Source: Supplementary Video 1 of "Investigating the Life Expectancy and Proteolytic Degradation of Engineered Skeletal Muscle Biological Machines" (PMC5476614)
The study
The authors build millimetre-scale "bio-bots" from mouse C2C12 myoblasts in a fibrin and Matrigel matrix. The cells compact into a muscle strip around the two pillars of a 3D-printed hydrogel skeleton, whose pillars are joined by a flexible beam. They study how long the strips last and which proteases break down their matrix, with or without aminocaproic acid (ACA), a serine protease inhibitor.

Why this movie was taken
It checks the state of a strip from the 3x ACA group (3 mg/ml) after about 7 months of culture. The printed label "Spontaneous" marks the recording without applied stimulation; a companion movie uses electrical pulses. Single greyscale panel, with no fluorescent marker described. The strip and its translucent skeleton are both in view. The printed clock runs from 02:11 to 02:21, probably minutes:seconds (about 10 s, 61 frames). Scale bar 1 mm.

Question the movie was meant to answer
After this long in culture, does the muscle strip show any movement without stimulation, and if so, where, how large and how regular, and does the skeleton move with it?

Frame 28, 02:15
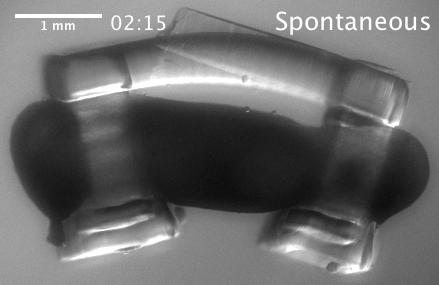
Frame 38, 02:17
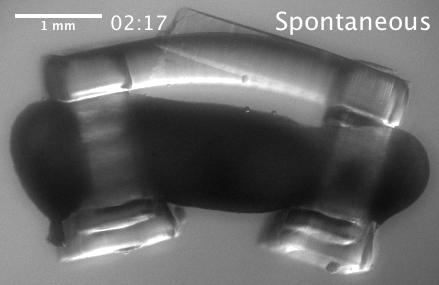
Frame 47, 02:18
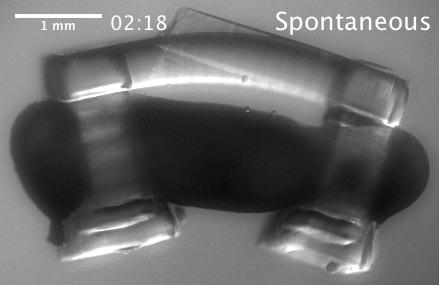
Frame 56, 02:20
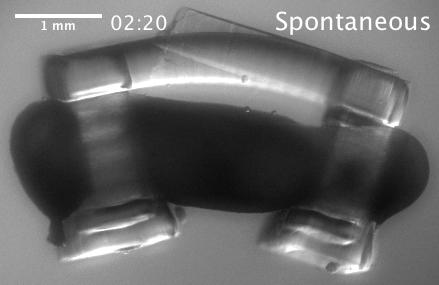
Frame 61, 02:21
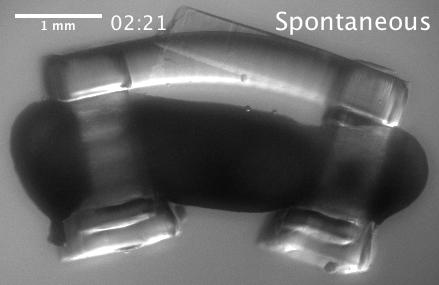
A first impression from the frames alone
The late rhythm locks to exactly three frames per beat, very close to 2.0 Hz. Seen: the last seven pulls peak at frames 43, 46, 49, 52, 55, 58 and 61, with no slip in frame phase. At about 6 frames per second this is 0.50 s per beat. A phase drift of about half a frame over six intervals would probably show as a split peak, so the mean period is probably within about 0.015 s of 0.50 s. Inference: this is tight for muscle with no nerve or pacemaker tissue, and it equals a pulse rate used in the companion movie. It could be a stable intrinsic pacemaker group, a rhythm left over from earlier pacing, or unlabelled or leaking stimulation. The uneven early intervals argue against simple pacing throughout, but do not exclude it late on.

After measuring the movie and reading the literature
Seven-month-old muscle speeds up to two beats per second
In one ten-second recording, a lab-grown muscle strip kept for seven months starts from rest, beats faster and ends with seven even beats near two per second; the paper's supplement already plots these beats, and what drives them was not tested.

What drives this beat was not tested, and the movie cannot settle it. What can be seen is narrower than the reader's title: in one bout of one strip, seven of seven late beats are evenly spaced near 2 Hz, at the end of a speed-up from rest.

The late pulls peak at frames 43 to 61, every third frame, in both feet, the beam, the right block and the right loop. Yet the values in neighbouring frames show the timing moving between frames 43 and 49; phase is stable in only five of the seven. Fitting a twitch shape gives a seven-beat period of 3.03-3.07 frames, depending on the assumed exposure. With 0.163-0.167 s per frame that is about 0.49-0.51 s. 'Exactly three frames' is partly whole-frame rounding.

The paced companion movie is the control. The same fit recovers its 1 Hz and 2 Hz beats, at about 0.99 and 0.497 s. So the late spontaneous rate cannot be told from 2 Hz, and its beats are as regular as the paced ones. That counts against my preferred reading, and a model with strictly constant late beats fits nearly as well as any other.

The early part favours an intrinsic rhythm. The strip is silent for about two seconds, its first intervals shorten from 5.1 to 3.3 frames, and beats 4-9 run near 1.85 Hz before the final rate. A single 2 Hz train with skipped beats over the whole record fails badly. Late capture by an unlabelled pulse, or a dial turned by hand, would need a mislabelled recording, but neither is excluded. Left-over training is unlikely: Methods give 1 Hz and the timeline places it on days 4-12.

Regular spontaneous firing is an established property of muscle without nerve, and cultured myotubes can fire together. The nearest opened paper reports 2.11 Hz baseline contractions in a similar C2C12 device, though with spinal cord attached. Coincidence with the round number 2 is therefore the simplest view; this is inference.

Supplementary Fig. S3c already plots all 15 beats of this record, including the pause, the uneven start and the even late beats, above the paced trace. The other figures opened do not show beat timing. The passages read state no rate and no speed-up. What is left as new is a sub-frame reading of one speed-up, of low general interest until several starts are filmed fast with the electrodes out.

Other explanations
(1) Unlabelled or leaking 2 Hz stimulation capturing the last seven beats, about 10%. For: rate within 1-3% of calibrated 2 Hz; constant last-seven model has BIC -341 to -347, against -345 to -353 for two plateaus, at most 12 units worse and equal at 0.7 exposure. Against: labels; the tissue must already be at about 1.85 Hz alone. Not excluded.

(2) An operator turning a stimulator up through about 1.85 to 2 Hz, about 7%. For: two steady plateaus is the best or joint-best description. Against: labels; the companion's 1-to-2 Hz change goes in one step (7.07 to 3.07-3.13 frames, then about 3.6), but that is a single switch.

(3) Rhythm left over from earlier pacing, about 4%. Against: training was 1 Hz and Fig. S2 shows it on days 4-12, about 200 days earlier; the strip is silent at first. Whether this strip was paced just before, or the order of the two recordings, is unknown.

(4) Sampling or clock artefact making the late rhythm look regular, about 4%. Whole-frame counting overstates the lock. Against: no identical neighbouring frames; the paced control is recovered correctly. Dropped frames cannot be fully excluded because the printed clock may come from a nominal rate.

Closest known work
Nearest outside the source: PMC7190368 (passages read). C2C12 muscle on a similar pillar skeleton contracts at a baseline of 2.11 Hz, with variable frequency. Same rate and device type; differs in having a spinal cord explant.

PMC5476614 (source; passages and supplement read): the same beats, plotted in S3c without rate analysis in the passages read.

PMC6444989 (passages read): C2C12 rings with motor neurons, periodic spontaneous twitches at about 1.6 then 0.9 per second.

PMC7411013 (passage read): nerve-free C2C12 tissue contracts spontaneously from about day 10 on; no rate in that passage.

PMC5095645 (passages read): cultured rat myotubes fire spontaneous, partly synchronised action potentials.

PMC4273590 (abstract opening only): fibrillation from spontaneous sodium-channel action potentials.

PMC9421439 (passages read): electrically driven C2C12 myooids; no matching rhythm found.

Left as new: only a sub-frame reading of the speed-up in one bout of one old strip.

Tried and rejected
Single 2 Hz grid with missed beats over all 15: rejected (rms 0.26). One constant period over the last 12: rejected (rms 0.12). Exponential-plus-linear warm-up: poor (rms 0.10). Linear speed-up over beats 4-15: rms 0.044-0.047, worse than two plateaus (0.038-0.041) but not absurd.

NOT rejected: strictly constant last seven (rms 0.036-0.038).

Results against my reading: late beats as regular as paced beats; constant-late model nearly as good as two plateaus; 'exactly 3.00' for the last five depends on assumed exposure (3.00 or 3.05).

Assumed exposure matters: 0.2- and 0.6-frame models gave larger residuals; the paced movie prefers full-frame exposure. The earlier point about bubbles in the paced movie is withdrawn as evidence, since bubbles can have other causes. Ten searches of titles and abstracts found no 2 Hz lock in nerve-free engineered muscle.

